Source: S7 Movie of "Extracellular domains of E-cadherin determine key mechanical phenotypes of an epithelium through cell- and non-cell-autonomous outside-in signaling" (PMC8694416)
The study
The authors express wild-type E-cadherin, or chimeras with some of its five extracellular (EC) domains replaced by those of cadherin-7, in S180 cells, which naturally lack cadherins. They compare cell adhesion, cell mechanics and migration. All constructs keep the E-cadherin transmembrane and cytoplasmic regions and carry eGFP.

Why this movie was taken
It is the wound-free gap closure assay. Cells were grown to over 95% confluence around a 500 µm masking insert, which was then removed without wounding the cells. Five rows, top to bottom: E-cad, 77EEE, 777EE, EE7EE, 7777E (letters give EC1 to EC5; E = E-cadherin, 7 = cadherin-7; in the cartoons blue = E-cadherin, red = cadherin-7). Greyscale transmitted-light images; no fluorescence is shown. The vertical dashed lines appear to mark the starting gap edges, though the caption does not say so. One image every 20 min; the caption states 10 h of migration; no clock is printed. Playback 4 frames per second. Scale bar 100 µm.

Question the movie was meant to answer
How do cells carrying each cadherin move into the open gap, and does this differ between the five groups?

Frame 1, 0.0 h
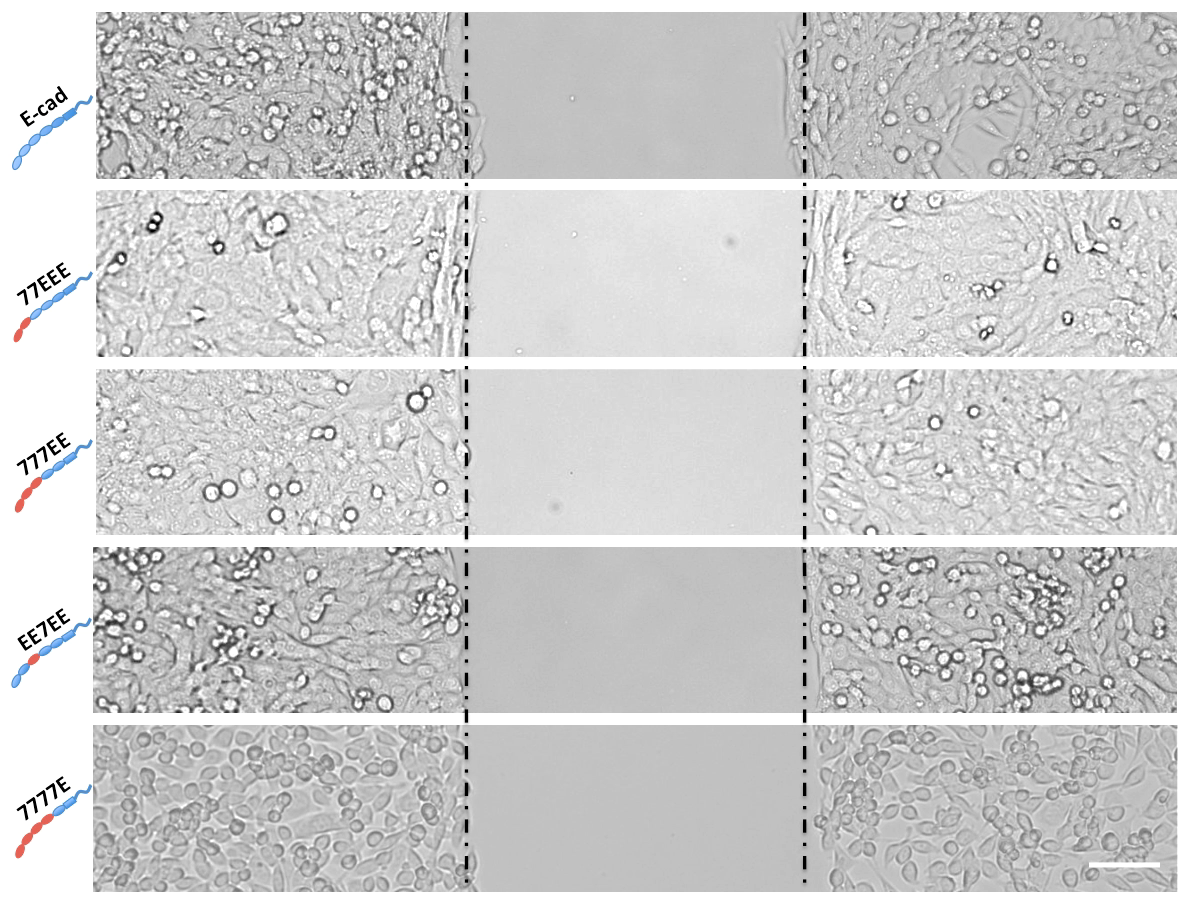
S180 cells are mouse sarcoma cells with no cadherins of their own, so the introduced construct should supply nearly all their cadherin adhesion. In E-cadherin, EC1 makes the main trans bond by strand swapping, reached through a transient X-dimer formed around EC1-EC2 (PMC9491697), and the cytoplasmic tail couples through catenins to actin. Every construct here keeps the E-cadherin tail, so the assay asks how the extracellular domains alone change the balance between holding neighbours and crawling. Cadherin-7 is a type II cadherin, known from migrating neural crest (PMC9475207) and generally associated with looser contacts. Because the insert was lifted rather than scraped, edge cells gain free space without wound signals.

All five gaps are still essentially empty, though one E-cad edge already lies about 40 µm inside its line, so the lines are not exact starting edges. E-cad, 77EEE, 777EE and EE7EE cells form crowded, mostly continuous layers, though the E-cad layer has sparse patches. Along the E-cad and 77EEE margins, edge cells lie stretched parallel to the border, probably moulded by the insert wall or by tension along the edge. 7777E cells instead sit as separate rounded or spindle-shaped bodies with bare substrate between them, consistent with weak cohesion or spreading, although lower density could contribute. Bright round cells, abundant in E-cad and EE7EE, may be dividing, dying or loosely attached; a still image cannot tell. These unequal starting layers matter when comparing advance.

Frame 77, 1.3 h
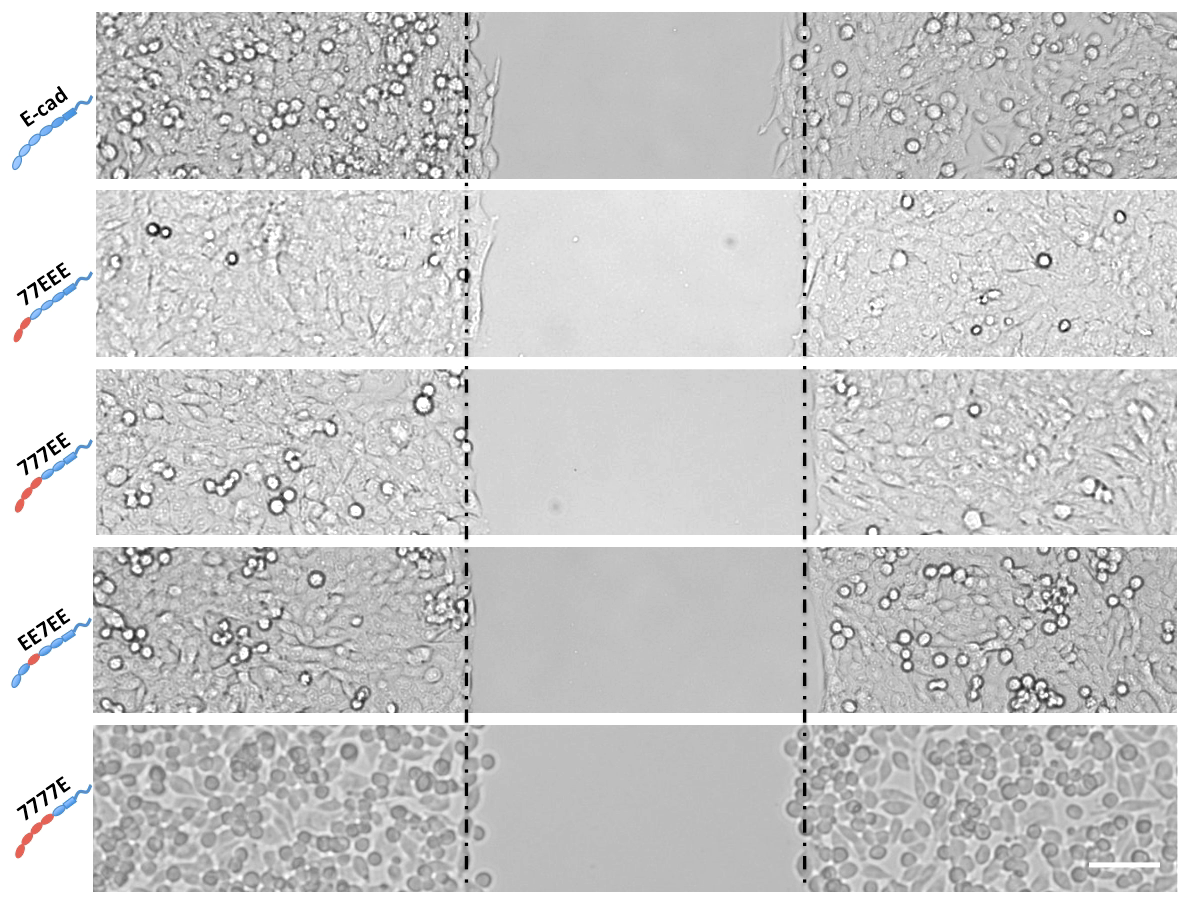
The edge cells have begun to move into the free space, and how they do it already differs between constructs. E-cad cells advance mainly on one side, by roughly 30 µm, as long cells still lying along the border. Their opposite edge, which started inside its line, gains only about 10 µm, but one cell there now sends a thin, slanted process into the gap. 77EEE cells also move mainly on one side, by about 20 µm. Neighbours probably keep the front under tension along its length, so it moves as a strip. Behind it, 77EEE cells look flatter and less bundled, and E-cad cells partly fill their bare patch, so spreading probably contributes as well as crawling. 777EE and EE7EE fronts barely cross, with only thin, flat margins.

7777E cells instead enter as separate round bodies with no continuous front, gaining roughly 20-25 µm per side, which fits weak cohesion, though blur could hide thin lamellae. Their layer appears to switch abruptly after the first image from separated spindles to crowded round cells, but the same broad flat cells can be recognised in both images, so this is a focus change rather than packing.

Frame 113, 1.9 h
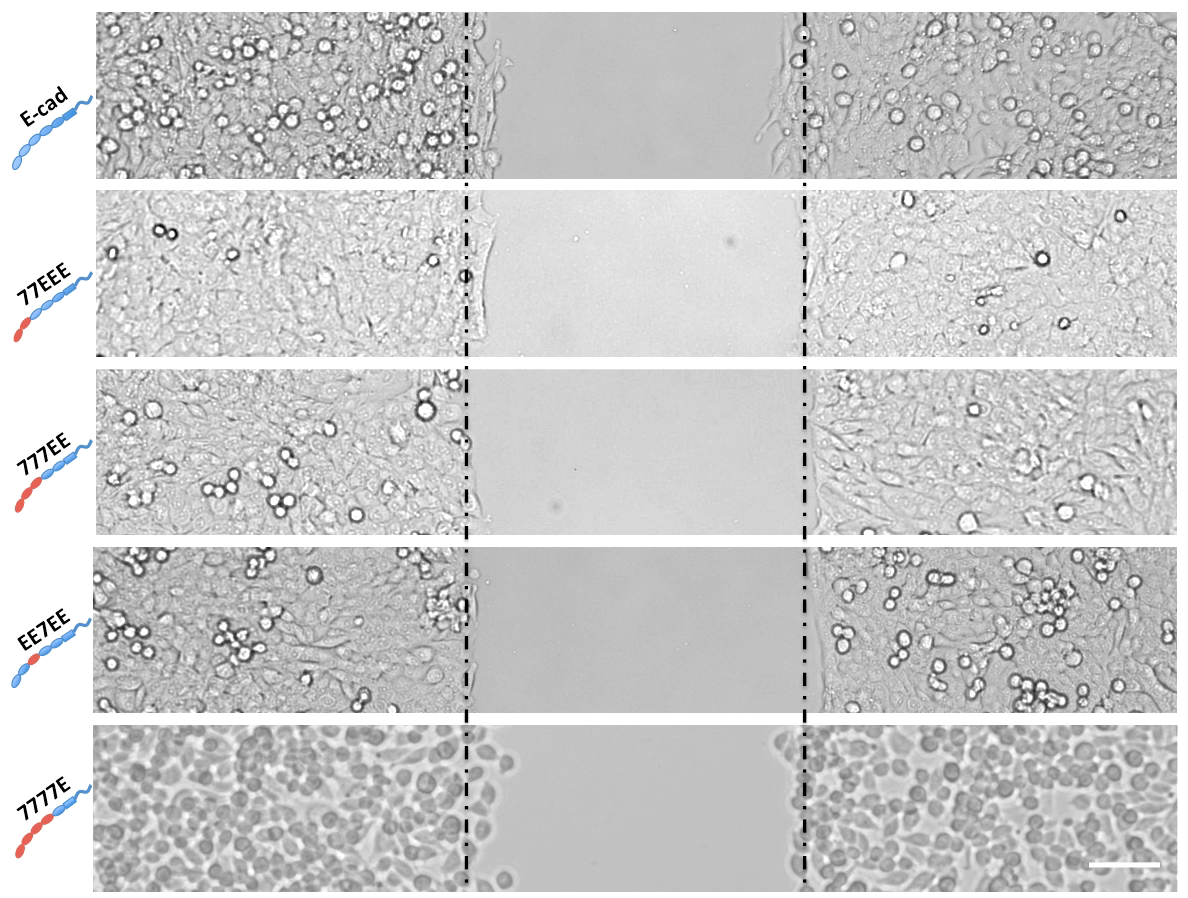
The 7777E cells advance most visibly, with a few at the border detaching and entering the gap alone. The farthest ones move up to about a cell diameter and turn from round to pear-shaped or angular. This suggests front-rear polarity and weak neighbour restraint, though loose attachment could also let them spread individually. Focus sharpened mid-interval and then blurred again, revealing rounded and spindle cells with bare substrate between them, so the layer is loosely packed and crowded only in appearance.

The cohesive fronts gain little. E-cad edge cells become less strictly aligned with the border, while the advanced 77EEE margin keeps a smooth concave outline between anchored points, probably a contractile actin arc. 777EE and EE7EE margins remain thin and nearly stationary. Behind the 777EE margin, spindle cells point toward the gap but have not crossed. Most EE7EE round cells stay put without flattening, while one 777EE cell becomes bright and knobbly, possibly blebbing or dying.

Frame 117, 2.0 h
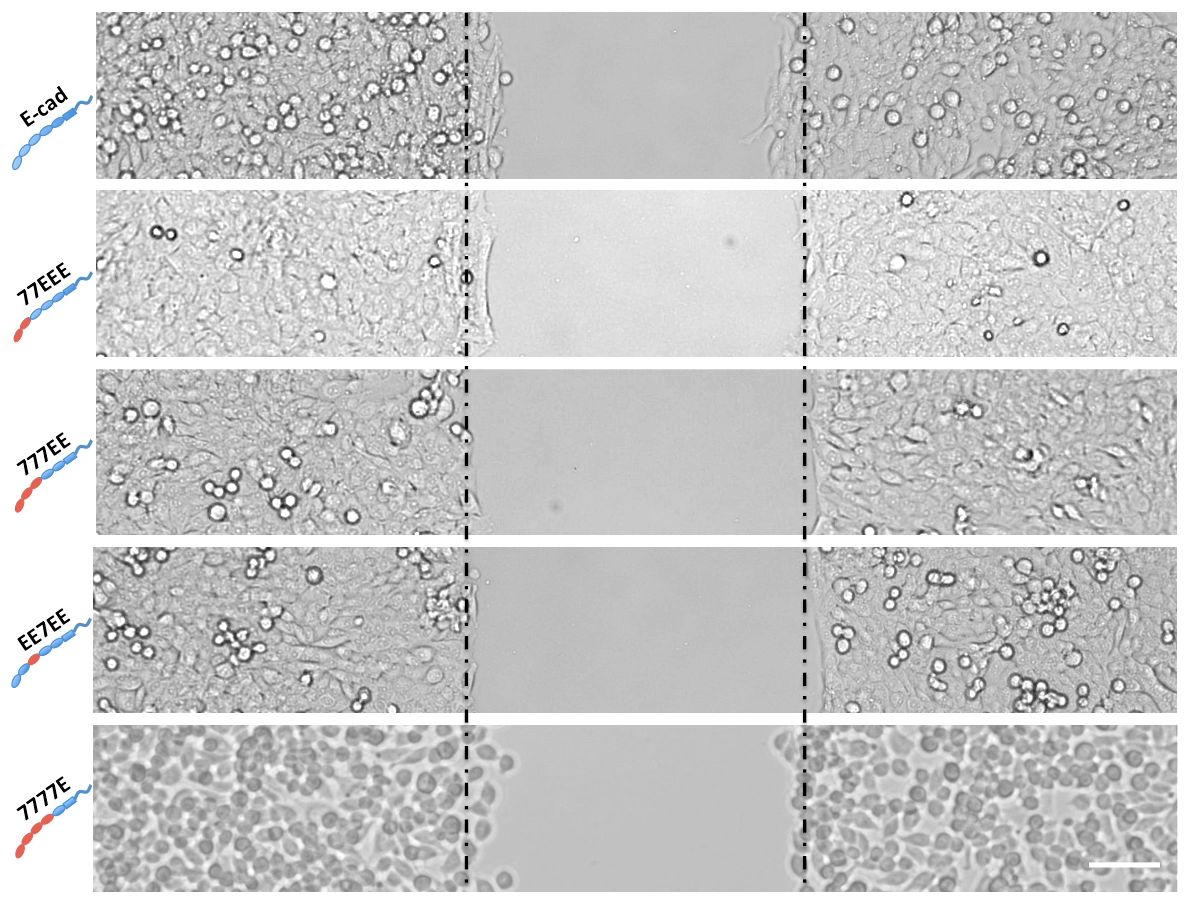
E-cad edge cells keep advancing as a joined front. On one side the front fills out into a smoother, more continuous border, as if neighbours are spreading while still held together. On the other, the cell that already reached a thin, slanted process into the gap now lengthens and broadens it into a fan, probably an actin-driven lamella. One border cell has become bright and round at the very front, possibly entering mitosis or losing its grip.

The 77EEE margin keeps its smooth concave arc with little gain. Cells in the 777EE layer reshape and shift well behind the edge, and new rounded clusters appear, some knobbly and possibly blebbing. The margin itself barely moves, so motility is not yet turning into advance.

EE7EE and 7777E match the previous frame almost cell for cell, even in their round cells. These rows are repeated images, so this says nothing about whether those cells have stalled.

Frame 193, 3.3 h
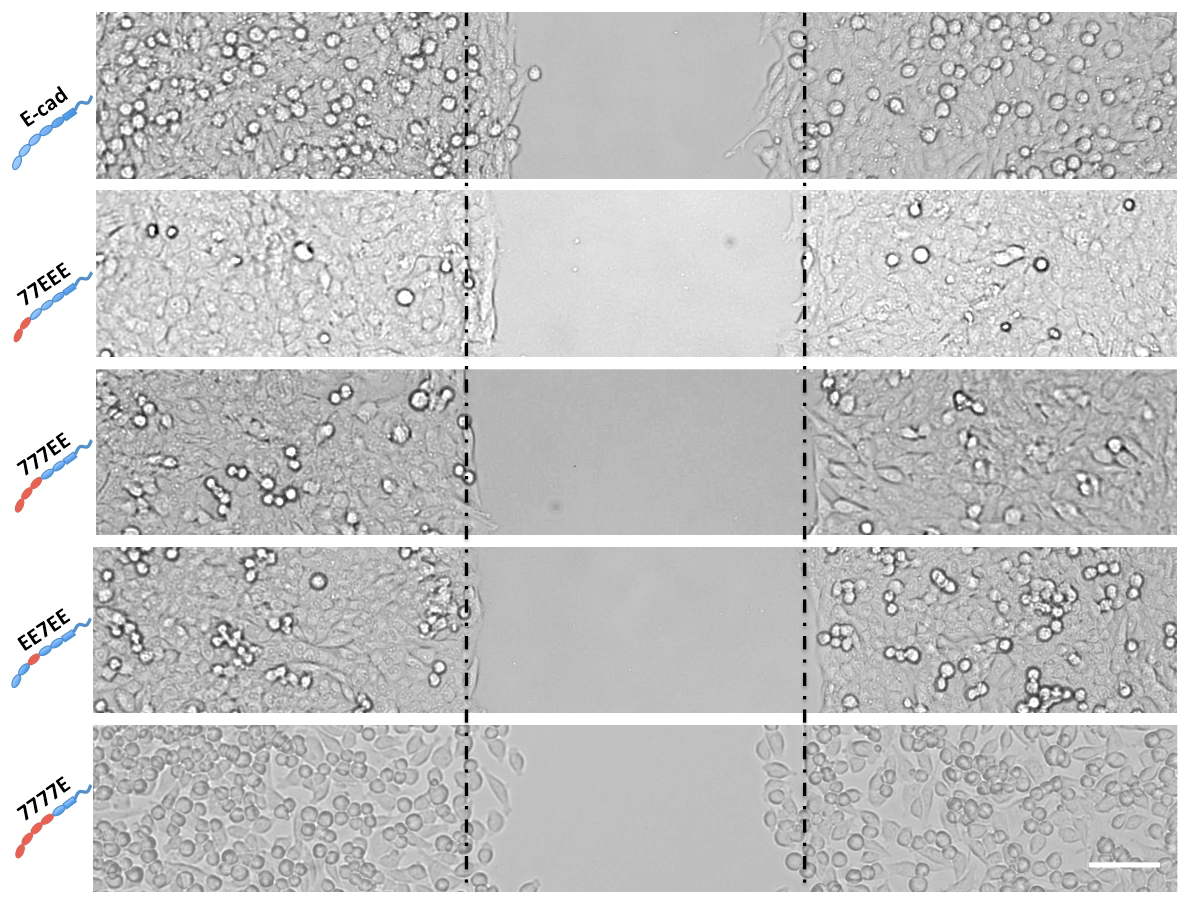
E-cad cells now make the clearest collective advance, gaining roughly 20-30 µm on one side while the front stays joined. On the other, the broad protrusion seen earlier has become a long, narrow process pointing into the gap, its base still among its neighbours. Pulling at the tip against cadherin-held contacts behind could stretch it this way. The round cell at the opposite front stays round for over an hour as it moves outward with the edge, so a loosely held passenger now seems likelier than mitosis.

7777E cells advance about as far but separately: sharper focus shows spindle and pear-shaped cells with bare substrate between them. Since several lie along or oblique to the border, their polarity is not consistently aimed inward.

The 77EEE and EE7EE margins barely move, and 777EE sends only a few thin processes across. Near the border in both 777EE and EE7EE, a cell rounds up and becomes a touching pair, consistent with division, so some round cells are probably mitotic.

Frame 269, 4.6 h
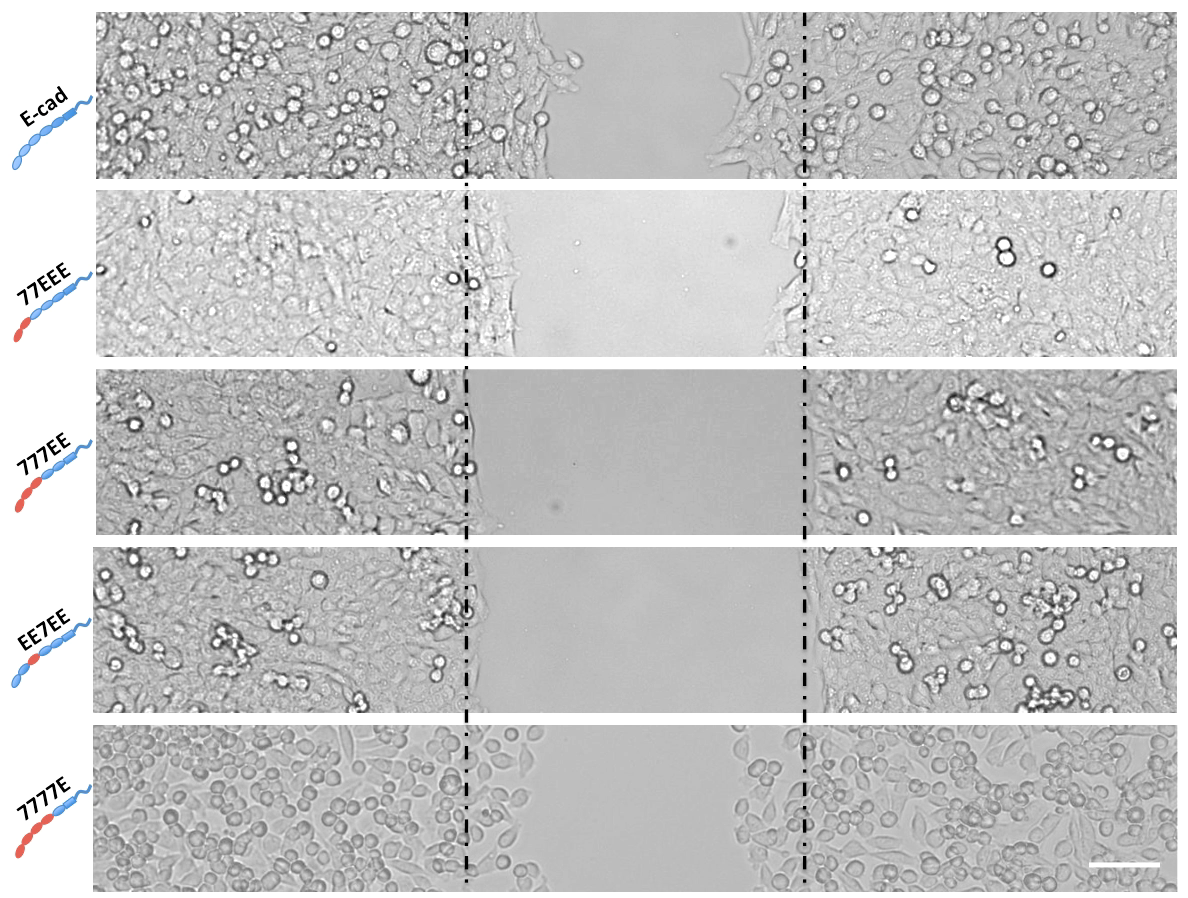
E-cad cells widen their collective lead: on one side they carry the joined front roughly 40 µm further. On the other, the single process has given way to several pointed cells with curved margins between them. These probably act as pulling points while cadherin-linked neighbours hold the intervening edge under tension. The round cell at the opposite front is now pear-shaped, with spread protrusions beside it, so it may be gripping and crawling rather than being carried, as I suggested.

The 77EEE sheet has resumed moving, gaining about 20-30 µm as its smooth arc breaks into short, angular protrusions. Behind the edge, one round cell splits into a pair that flattens back into the layer within about an hour, good evidence of mitosis.

7777E cells advance comparably but still separately, many staying rounded. 777EE and EE7EE margins remain nearly stationary, although 777EE cells reshape behind theirs. Since E-cad cells advance while joined, cohesion alone does not explain this stalling; weak protrusion or poor force transmission are possibilities.

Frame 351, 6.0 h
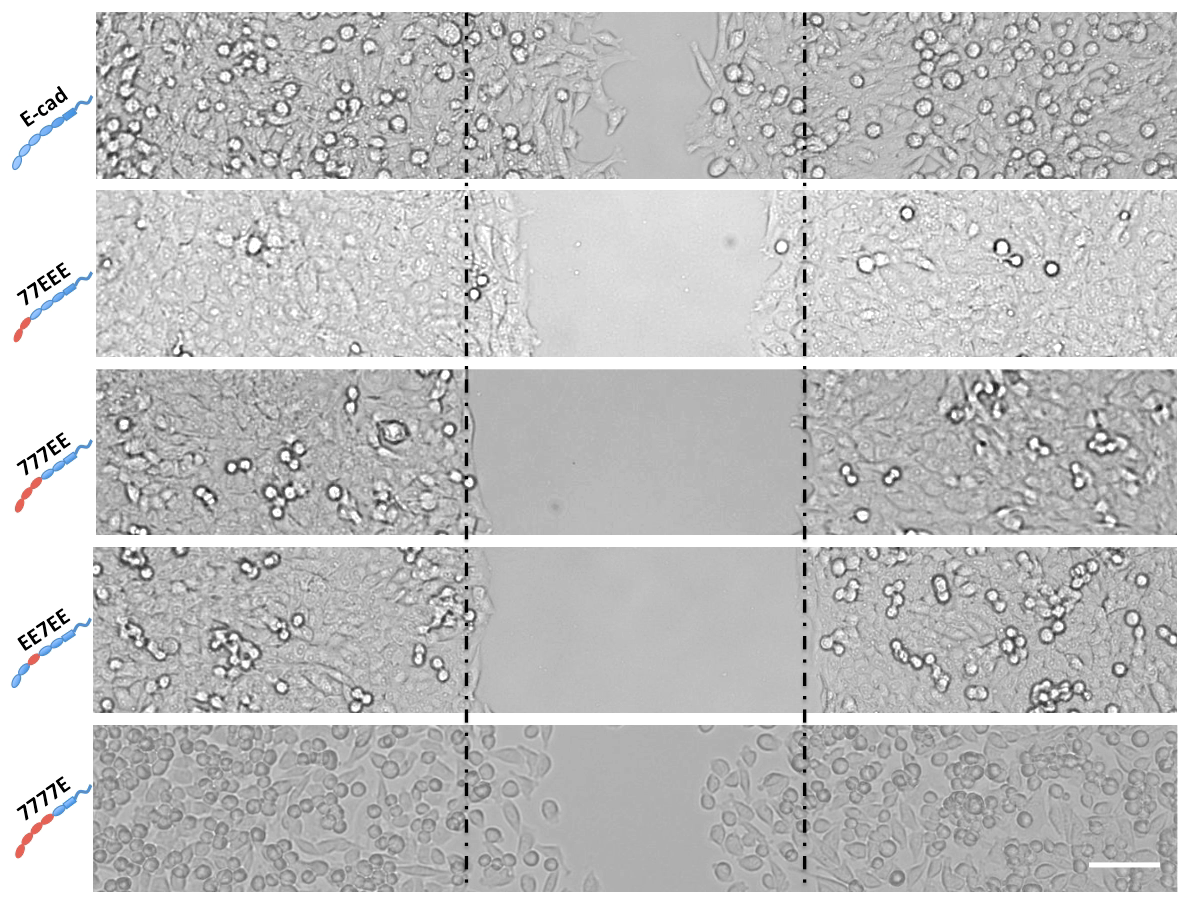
E-cad cells speed up, but their front becomes less strictly joined. On one side, pointed cells reach into the gap and the edge gains roughly 50-70 µm in places, leaving a deep curved bay. One angular cell now sits ahead, apparently free of its neighbours. Traction at its front has probably overcome its cadherin contacts, so E-cad bonds seem to restrain leaders without always holding them. The opposite side also narrows the gap, partly through long cells still lying along the border.

77EEE cells add about 20-25 µm per side as a continuous, ragged sheet. 7777E cells advance around 40 µm per side, well separated and more often pear-shaped, as polarised crawling would produce.

777EE and EE7EE margins remain almost stationary. Scattered round EE7EE cells instead join into strings, so they can move or be carried, and they stick together without spreading. A round 777EE cell becomes a pair, probably by division, but an older pair stays round for over an hour, suggesting poor respreading or weak substrate attachment.

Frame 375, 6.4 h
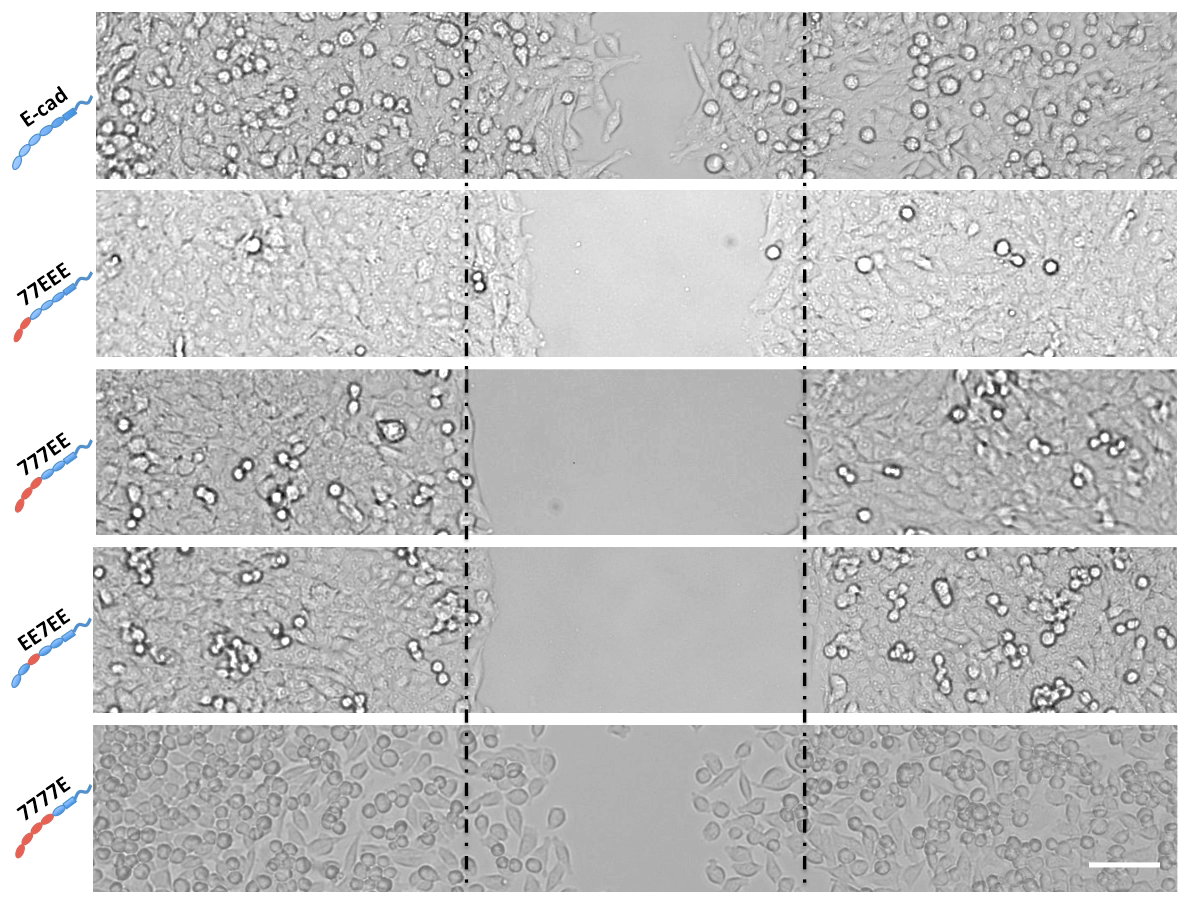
E-cad cells are mostly extending leading processes over this short interval, while the cell bodies behind gain less ground. On one side, a pointed cell lengthens its tip roughly 10-15 µm further into the gap; on the other, a thin process sweeps inward by about 20 µm from a base still among its neighbours. Protrusion therefore runs ahead of translocation, probably because the rear is still held by cadherin contacts and substrate adhesions. The angular cell that looked free has become a spindle without moving deeper, and its tapered end points toward a neighbour's process. Losing contact has not turned it into a fast invader, and it may be re-attaching.

7777E cells creep about 10-15 µm inward, and more leaders on one side are now pear-shaped or spindle-shaped, so polarisation continues without cohesion. 77EEE gains little, its edge still joined, with a round cell shifting outward beside it.

777EE and EE7EE margins stay stalled. Round EE7EE cells regroup, and one string appears to split, so their mutual attachments probably remain changeable.

